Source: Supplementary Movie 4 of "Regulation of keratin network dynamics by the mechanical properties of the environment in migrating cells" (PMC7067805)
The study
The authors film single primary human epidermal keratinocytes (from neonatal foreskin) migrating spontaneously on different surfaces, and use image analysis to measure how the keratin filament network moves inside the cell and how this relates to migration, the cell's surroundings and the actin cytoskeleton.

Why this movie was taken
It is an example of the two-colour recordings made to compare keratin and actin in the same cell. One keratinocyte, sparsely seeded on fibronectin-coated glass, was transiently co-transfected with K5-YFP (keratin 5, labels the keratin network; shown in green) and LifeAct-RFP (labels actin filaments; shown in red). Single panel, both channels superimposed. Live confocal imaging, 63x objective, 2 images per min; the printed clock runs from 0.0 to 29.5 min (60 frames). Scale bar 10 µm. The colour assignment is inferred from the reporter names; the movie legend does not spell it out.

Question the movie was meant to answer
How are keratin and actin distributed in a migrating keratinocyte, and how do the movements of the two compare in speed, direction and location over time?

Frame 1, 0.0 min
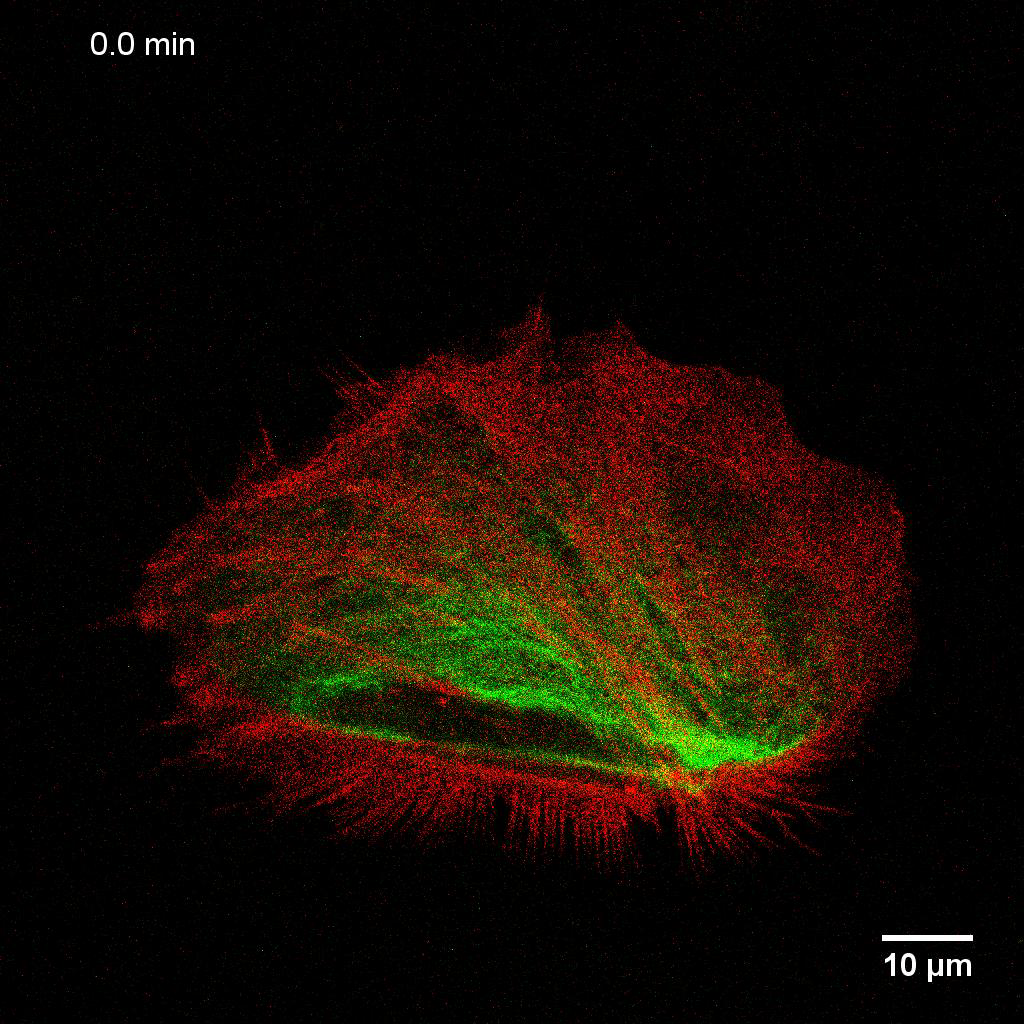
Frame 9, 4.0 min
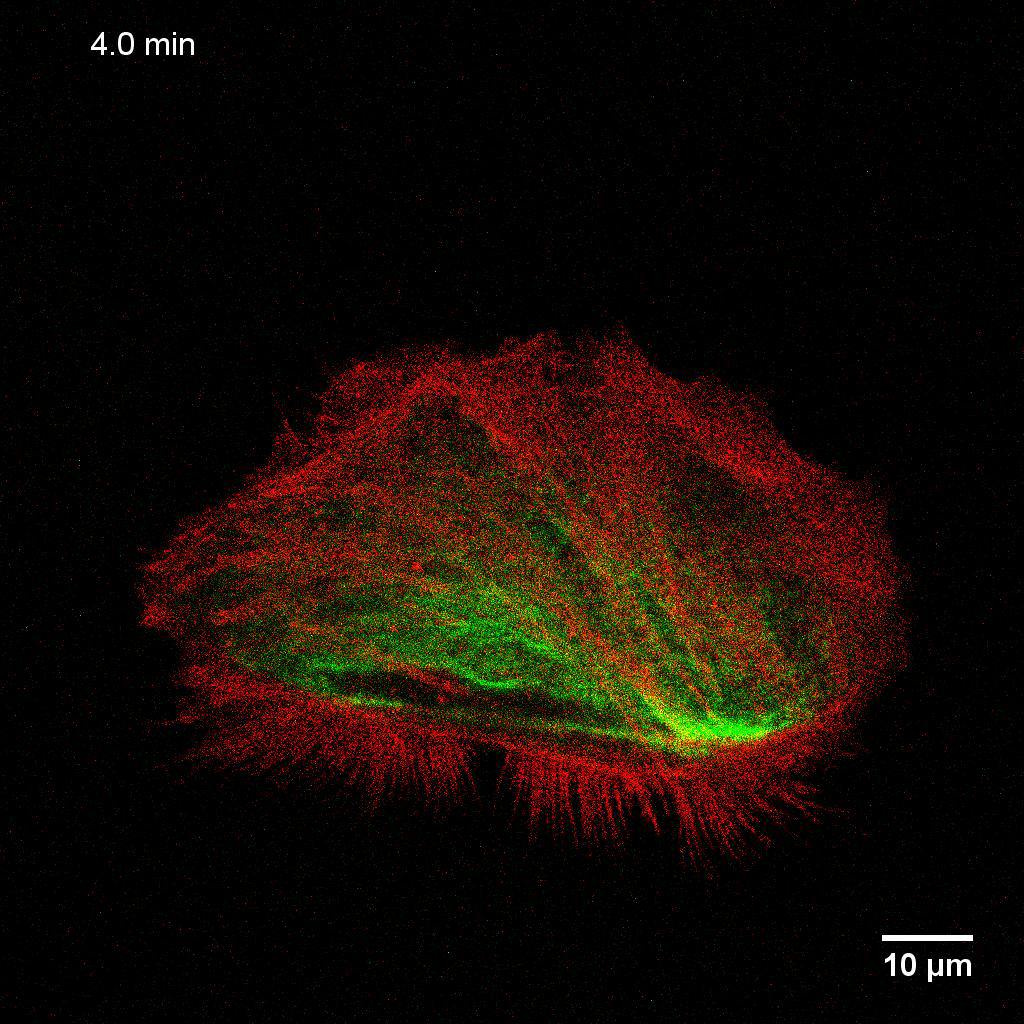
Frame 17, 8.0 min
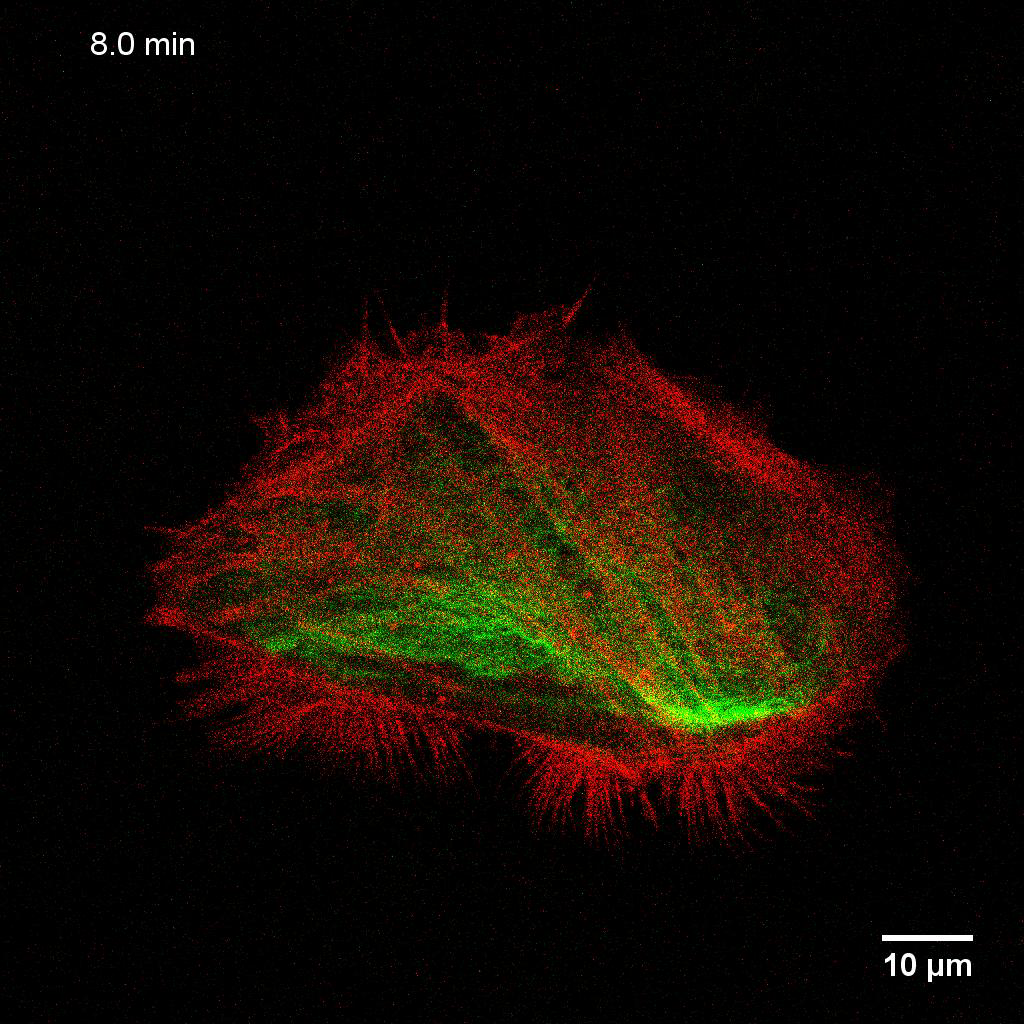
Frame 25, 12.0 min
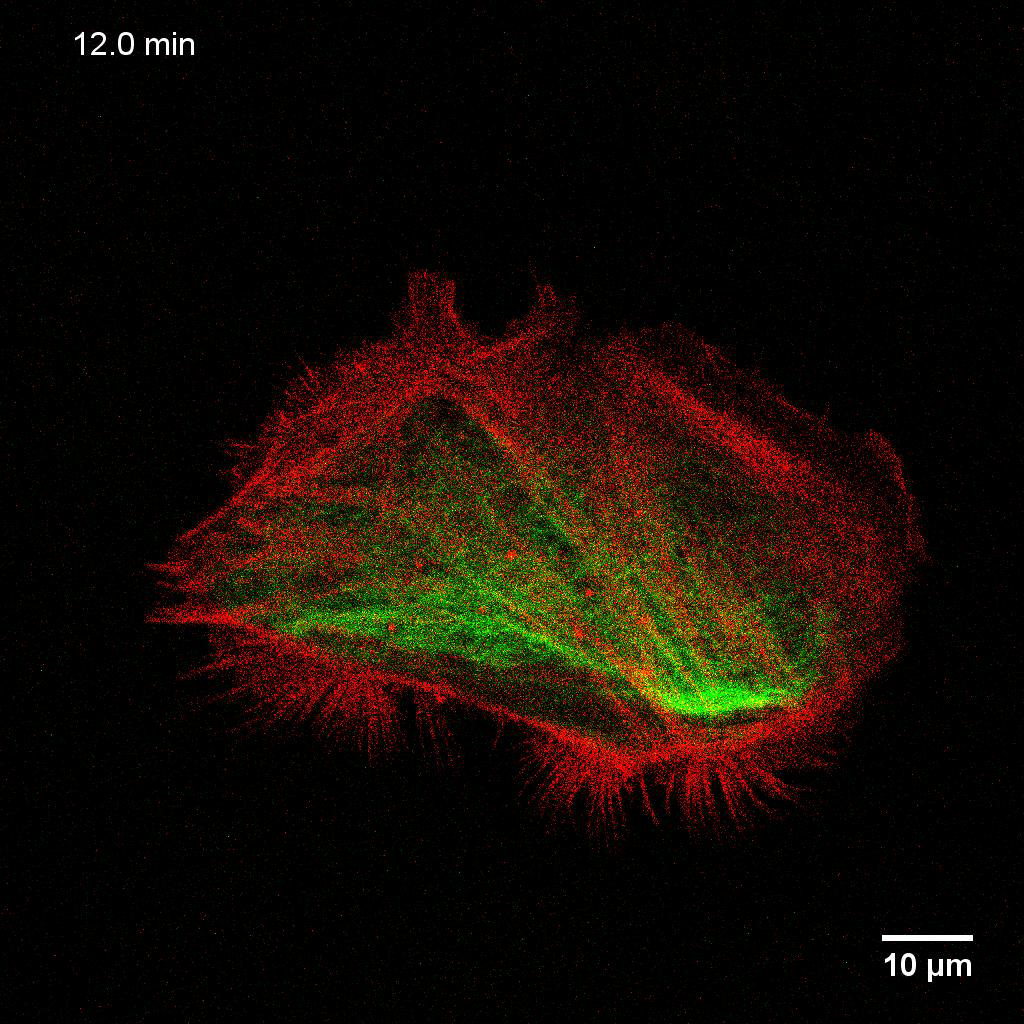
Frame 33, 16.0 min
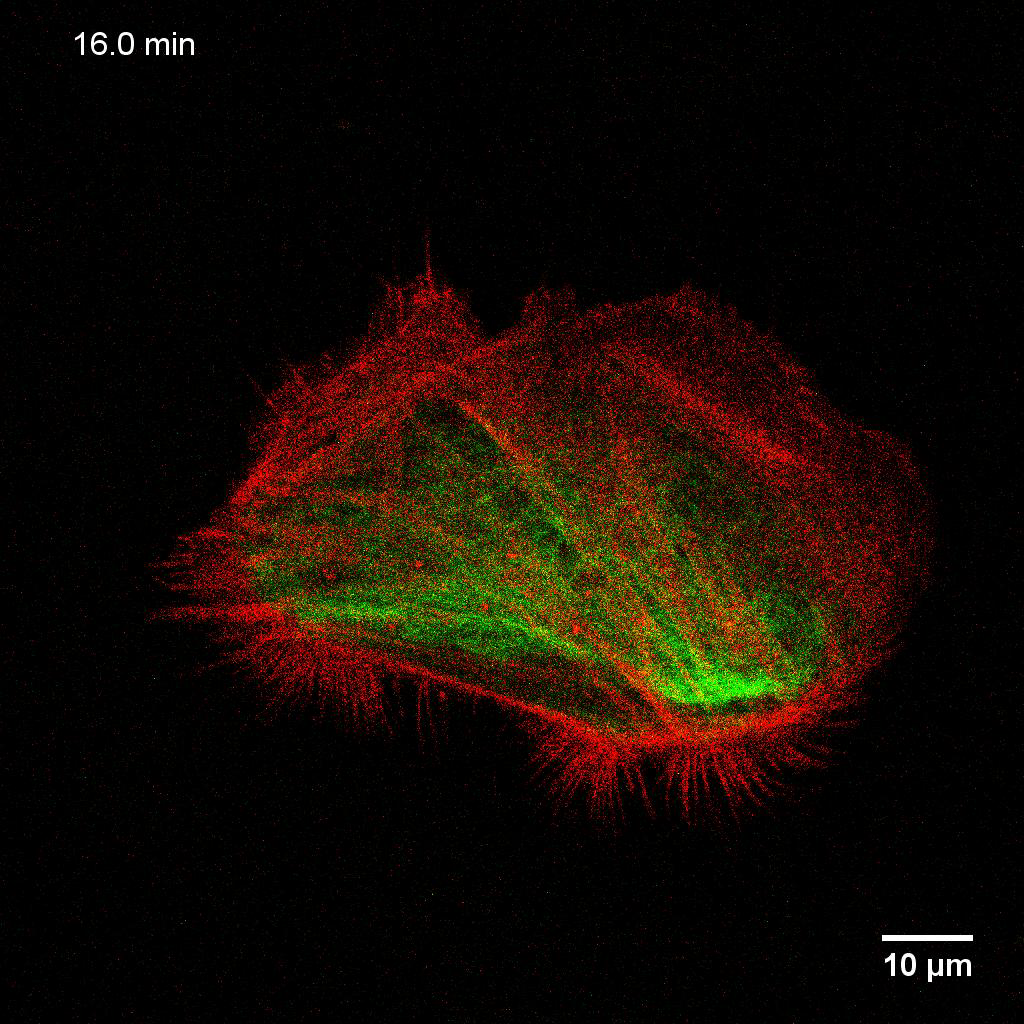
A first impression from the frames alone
Keratin builds up in the interior without visible sliding while the vacated rear loses it. Seen: keratin thickens across the middle of the cell while its recognisable tracks hardly move. My earlier measurements gave a rise of about 3.5-fold in the static interior, a loss of over 90% behind the final rear edge, and a total within about 10%. A steady total argues against bleaching or new expression as the main cause. Inference: subunits released at the rear could reassemble in place, or the thick cell body with its own keratin could move forward above a stationary ventral layer. Inward sliding of the network alone would not explain it. These alternatives give keratin very different roles in migration.

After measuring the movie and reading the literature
Keratin mesh stays put while growing denser
In one crawling skin cell, the keratin mesh in the front half and interior stays almost fixed over the glass and becomes nearly three times brighter in the imaged slice, while the keratin at the rear disappears; measured sliding explains only about 16-32% of the gain, but one optical slice cannot show whether new filament is really added.

The decisive tests, a z-stack or marked keratin, cannot be run on this film. What follows is a sound observation with an untested cause.

A crawling keratinocyte could drag its keratin mesh, or leave it attached below, building ahead and dissolving behind. In Movie 4 (one cell) total keratin signal stays within about 9% after removing leak from red while the cell travels about 12 µm. In the interior, 138 patches each stay below 0.15 µm/min yet brighten 2.8-fold in sum; the vacated rear loses 96%. The tracker recovers an imposed drift. Sliding filaments carry in 26% of the gain, 16-32% across settings; an independent residual map leaves 73% as local source. Without choosing static patches, the summed gain in pixels with keratin early and late is smaller, 1.73-fold.

Seen from the cell, little changes: the early map moved with the cell matches the late one at r = 0.91, against 0.31 unmoved. A steady gradient passes over a mesh almost at rest. The paper reports this from the cell's side: retrograde flow and a network thinning towards the front. Its two-colour pipeline, Fig. S8, removes cell movement first. I found no dish-frame balance in it.

The other three films agree at the front: in the foremost keratin zone the mesh moves within 6% of zero relative to cell speed and brightens in 94-98% of patches. Nearer the centre it is dragged more, at 0.2-0.5 of cell speed, and nearly no patch is static all film long. The broad static interior is thus a feature of Movie 4, and partly of Movie 1. Movie 3's dish frame is unverified.

Why does signal rise? Filament contrast doubles, favouring added filament, and actin signal does not rise. But gaps between filaments rise 3.0-fold against 2.1-fold for filament contrast, so unresolved keratin grows too. A sharp layer moving with the cell would have shown at about 30% of intensity; one blurred by about 1 µm or more could hide. I give local addition about 55% as the main cause and the moving cell body about 35%. The mesh also remodels, with little pattern left after 27 min. Recycling of rear subunits to the interior is untested.

The nearest work shows hemidesmosome-anchored keratin growth at the leading edge of migrating cells; modelling already favours assembly throughout the cytoplasm. New here is the dish-frame balance, a modest addition.

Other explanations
1. Thick cell body with its own keratin moving forward over, or into, the slice (about 35% as main cause; raised after the new test). For: intensity map travels at cell speed; gaps rise 3.0x. Against: no correlation peak at the cell displacement, about -0.05 to 0.07 at fine and middle scales except 0.29 -> 0.07 tails. Control: a sharp rigid layer of 30% gave 0.12-0.25 and of 50% 0.37-0.57. Limit, measured: blurred by about 0.9 µm, a 30% layer gives only 0.00-0.16, and blurred by 1.5 µm even 50% gives 0.02, 0.00 and 0.21. Blurred, deforming or newly entering keratin is therefore not excluded. Red fell, which argues against simple thickening.
2. Focal drift (about 7%). Against: total steady, stress fibres sharp throughout, gain/loss border follows the rear.
3. In-plane sliding or compression: real at the rear, but 16-32% of the gain.
4. Bleaching, new expression, scaling, crosstalk (<3%): total within about 9%, crosstalk subtracted.

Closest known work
Nearest opened: PMC7924876. In wound-edge HaCaT cells keratin nucleates at hemidesmosomes at the leading edge, stays attached, elongates and joins the network; hemidesmosomes disassemble at the trailing edge. Same: substrate-attached growth with rear loss of the anchors. Left as new: a dish-frame mass balance across the interior of a single migrating cell.
PMC7067805 (source, opened): cell-frame flow and the density gradient, from which near-stationarity can be deduced; no mass balance.
PMC4379186 (opened, passages): best model has assembly throughout the cytoplasm, perinuclear disassembly and active transport. Differs: averaged 1-D shape-normalised cells, no migration, transport-dominated.
Moch et al. 2013 (PMC3696749): not openable; known only through PMC4379186.
PMC12193469, PMC4805305, PMC9131083: abstracts only, not opened.

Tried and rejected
- Bleaching, general brightening, repeated frames: steady totals and frame differences.
- Crosstalk: 9%, subtracted; green-red fine-pattern correlation 0 to -0.1.
- Tracker insensitivity: imposed shift recovered.
- Selection of static patches: tested; unselected gain is smaller, 1.73x summed.
- Dependence of the advected share on settings: 16-32%.
- Hidden moving layer: sharp layer of about 30% would be seen; blurred layer would not.
- Pattern persistence as proof of the same filaments: rejected, correlation 0.05 at the end.
- Whole-film static test in other movies: nearly no nodes; whole-span patches moved forward and may slip; replaced by 3-min zones. The main-movie "BF shift" printed in a check used random placeholder images and means nothing; Movie 4 has no bright field or fixed debris, so its stage stability rests on the stationary mesh itself.
- Tracing rear keratin to the interior: not possible.

